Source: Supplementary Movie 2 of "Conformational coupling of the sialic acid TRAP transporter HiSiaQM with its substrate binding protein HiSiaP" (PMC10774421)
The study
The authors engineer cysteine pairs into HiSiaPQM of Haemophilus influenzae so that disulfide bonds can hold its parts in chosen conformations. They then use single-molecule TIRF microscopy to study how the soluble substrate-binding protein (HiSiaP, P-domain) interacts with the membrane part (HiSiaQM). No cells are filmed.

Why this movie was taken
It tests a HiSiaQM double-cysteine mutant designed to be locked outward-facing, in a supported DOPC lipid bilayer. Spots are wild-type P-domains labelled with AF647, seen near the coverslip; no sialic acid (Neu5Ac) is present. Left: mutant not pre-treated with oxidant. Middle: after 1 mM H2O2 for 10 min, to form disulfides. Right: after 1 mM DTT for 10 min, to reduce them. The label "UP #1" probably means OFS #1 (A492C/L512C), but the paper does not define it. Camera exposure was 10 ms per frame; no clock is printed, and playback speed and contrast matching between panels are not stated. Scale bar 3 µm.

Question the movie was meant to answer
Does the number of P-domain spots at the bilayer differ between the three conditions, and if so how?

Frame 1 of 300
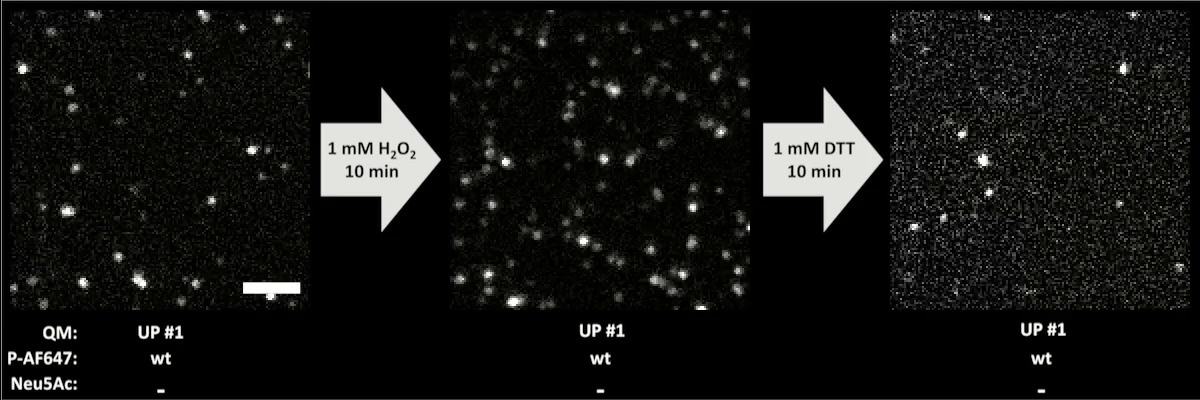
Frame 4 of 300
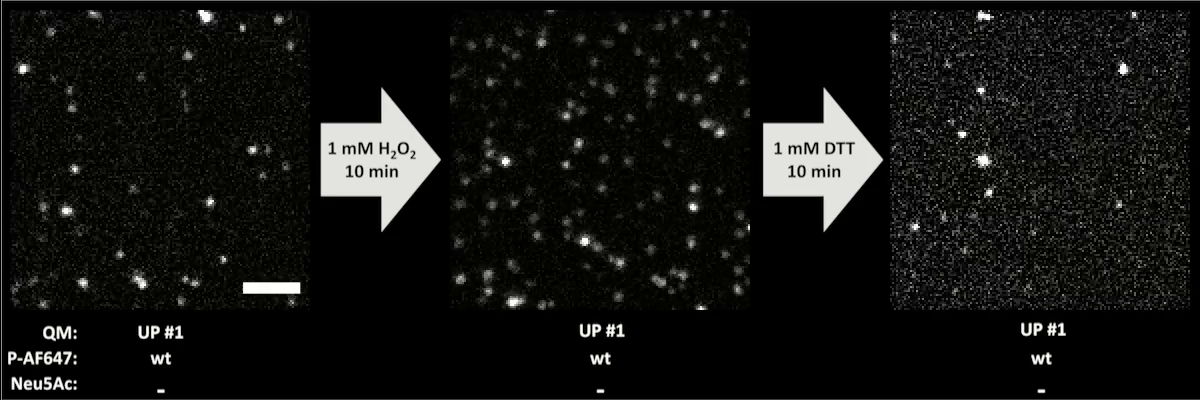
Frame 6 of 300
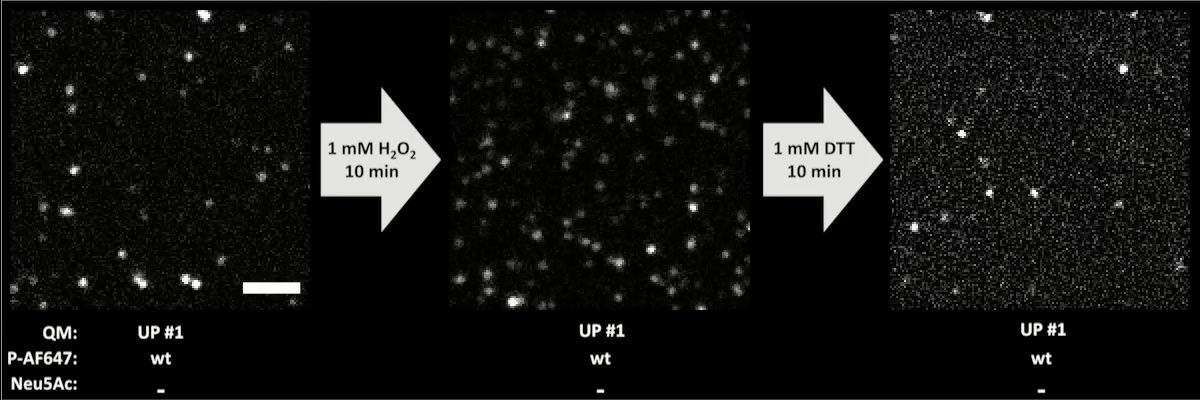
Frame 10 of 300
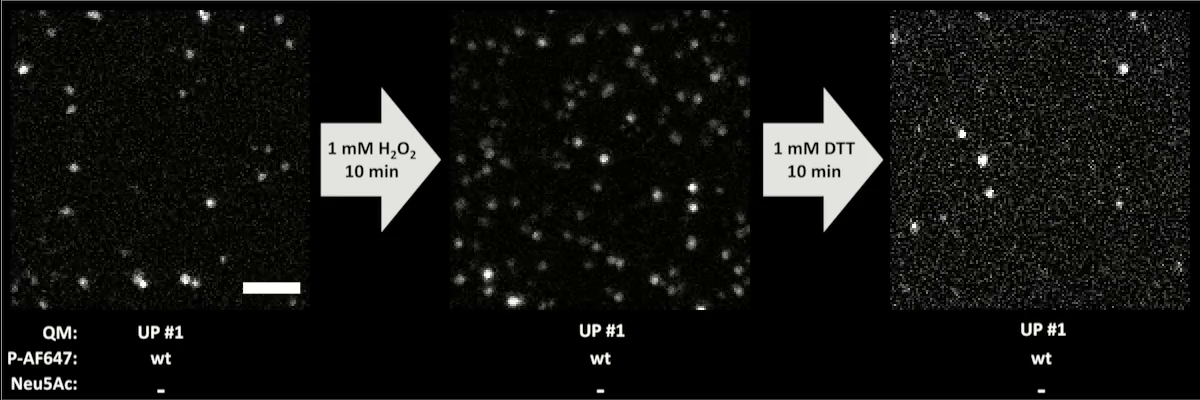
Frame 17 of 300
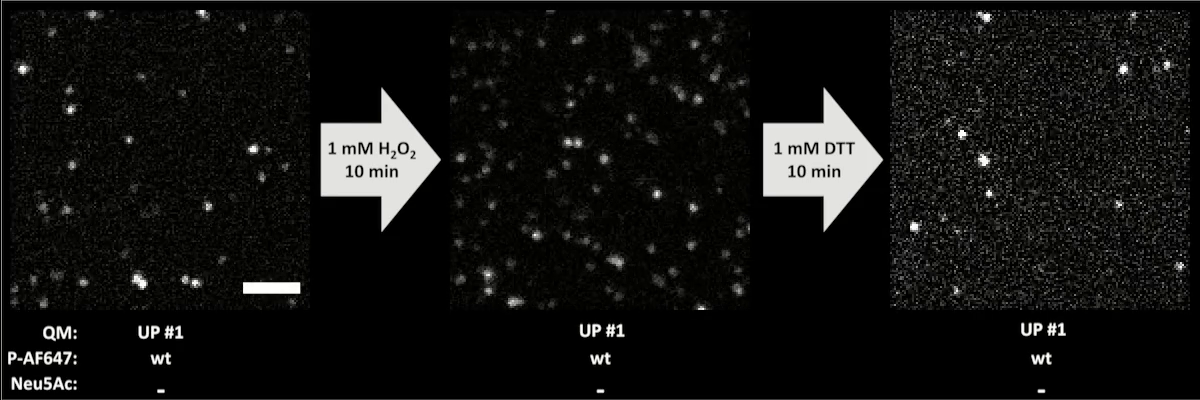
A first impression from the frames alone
The oxidized bilayer loses most of its starting P-domains but keeps being refilled, so its relative excess over untreated grows. Seen: my counts fall from about 80-100 to 25 and then 15-20 after H2O2, and from about 35 to 11 and then 5 untreated. The excess over untreated therefore goes from roughly 2.5-fold to 3-4-fold. New signals keep appearing on oxidized QM to the end. Inference: the first frames contain P-domains that were bound before recording and then bleached or left, while late frames mainly report new arrivals. A growing late excess with similar stays points to more frequent productive docking (more competent QM or a higher on-rate) rather than slower release. That would suit an outward-facing QM offering a ready docking surface to Neu5Ac-free P. The counts are by eye, and contrast matching is unknown.

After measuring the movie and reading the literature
Oxidized bilayer's growing lead is not established
Fluorescent binding-protein spots fade in all three panels while new ones keep appearing on the oxidized one, but whether its lead over the untreated panel grows depends on the brightness cut-off and on one late loss of spots in the untreated panel.

The movie asks whether locking the membrane part of a sialic acid transporter outward-facing changes how often its empty binding protein (P) docks. The first reader saw spots fade everywhere, less so in relative terms after oxidation, and inferred a growing excess from more frequent docking. There is one field per condition, and laser power, bleaching and transporter density cannot be tested here.

The fading is real. With thresholds matched to panel noise, spots fall from 39 to 10 untreated, 109 to 43 oxidized and 14 to 5 after DTT. All 17 panels of Movie 1 also end with fewer spots. P was pre-incubated and no wash before imaging is described, so a pre-bound pool that bleaches or leaves, over a smaller exchanging population, is the simplest account; it is inferred.

The growing excess is not established. The panels have very different display gains. At all five cuts tried, the oxidized/untreated ratio first falls. It then ends above its starting value at both noise-matched cuts, near it at the brightness-matched cut, and below it at both single-threshold cuts. The rise follows the loss of about eight untreated spots; five tracks present from frame 1 end within frames 166-177 while other persistent spots keep their brightness. Bootstrap intervals include no growth at 5 of 5 cuts, and the lead over the DTT panel does not grow. Two results go the other way: no single untreated tile creates the noise-cut growth (1.34-1.87 with any tile dropped), and the ratio of track starts rises from 424/93 to 288/42.

Oxidized membrane does keep gaining tracks, about five times as many as untreated (520 versus 105), with similar dwell (medians 8 and 8 frames). More events rather than longer stays therefore fits, and agrees with the paper's plotted rates of about 0.47, 0.87 and 0.25 and its reviewers' dwell table, which lacks untreated and DTT rows. But starts are not clean arrivals: 40 of 42 late untreated starts and 220 of 288 oxidized ones lie where an earlier track ended, against 5 and 150 for locally shifted positions; after DTT it is 11 of 31. Blinking, mobile P and local rebinding, known for C2 domains, could all contribute.

One lead remains: starting sites empty faster after oxidation than untreated (13% versus 52% of signal at frame 60). Movie 1 panels often empty that fast too, so the untreated field may be the unusual one. Raw recordings at several laser powers, with transporter counted in a second colour, would decide it.

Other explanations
1. Reader's full reading, a truly growing excess from more productive docking: about 15-20%. For: noise-cut bins and starts ratio. Against: brightness and single-threshold cuts, bootstrap.

2. Slower release after oxidation: about 5%. Against: similar dwell; first-frame sites empty faster in M (13% of signal at frame 60, versus 52% L and 70% R). A cruder occupancy measure gives a smaller gap (0.47, 0.68, 0.70) and no gap at the end (0.22-0.24).

3. Display scaling. For: gain differs and the sign of growth follows the cut. It cannot explain the early excess itself, present at all 5 cuts (2.1-2.9-fold).

4. Persistent, perhaps stuck, spots hold up the untreated count. First-frame tracks over 100 frames: 14/36 L, 16/109 M, 3/12 R. Similar numbers in L and M, but R is lower, so a constant stuck background is not shown.

5. Focus or laser step in L near frame 170: rejected.

6. Blinking, mobile or locally rebinding P instead of new P from solution: partly true.

7. Longer incubation with P during H2O2: no time-only control seen; the drop after 10 more min with DTT argues against simple accumulation.

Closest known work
Nearest: PMC10774421 (source, opened): same experiment, same direction, as total rates; dwell times in its review file. Left as new: only the spot-count time course, which does not establish growth. PMC9352664 (opened at TIRF passages): same assay; P lands from bulk on defined points; about 50% fewer events without sialic acid; no disulfide locking, and no bleaching time course in the passages read. PMC4671060 (opened at passages): C2 domains leave a supported bilayer and rebind after short bulk excursions; a precedent for local rebinding, with a lipid target. PMC8096815 (listed only): kinetic tracking framework.

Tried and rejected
One display threshold across panels: gain differs. Negative-peak false-positive control: unusable, filter rings scale with spot number and R is clipped at zero. Raw starts as solution binding: most reuse old sites in L and M. Unvisited-area start rate, late: M 0.244, L 0.019, R 0.127 per frame per field on only 6, 2 and 15 events; it favours M but is too sparse and may be biased toward QM-poor membrane. Focus or laser step in L: rejected. A single L patch causing the growth: rejected. Movie 1 as a growth test: no before/after pair.

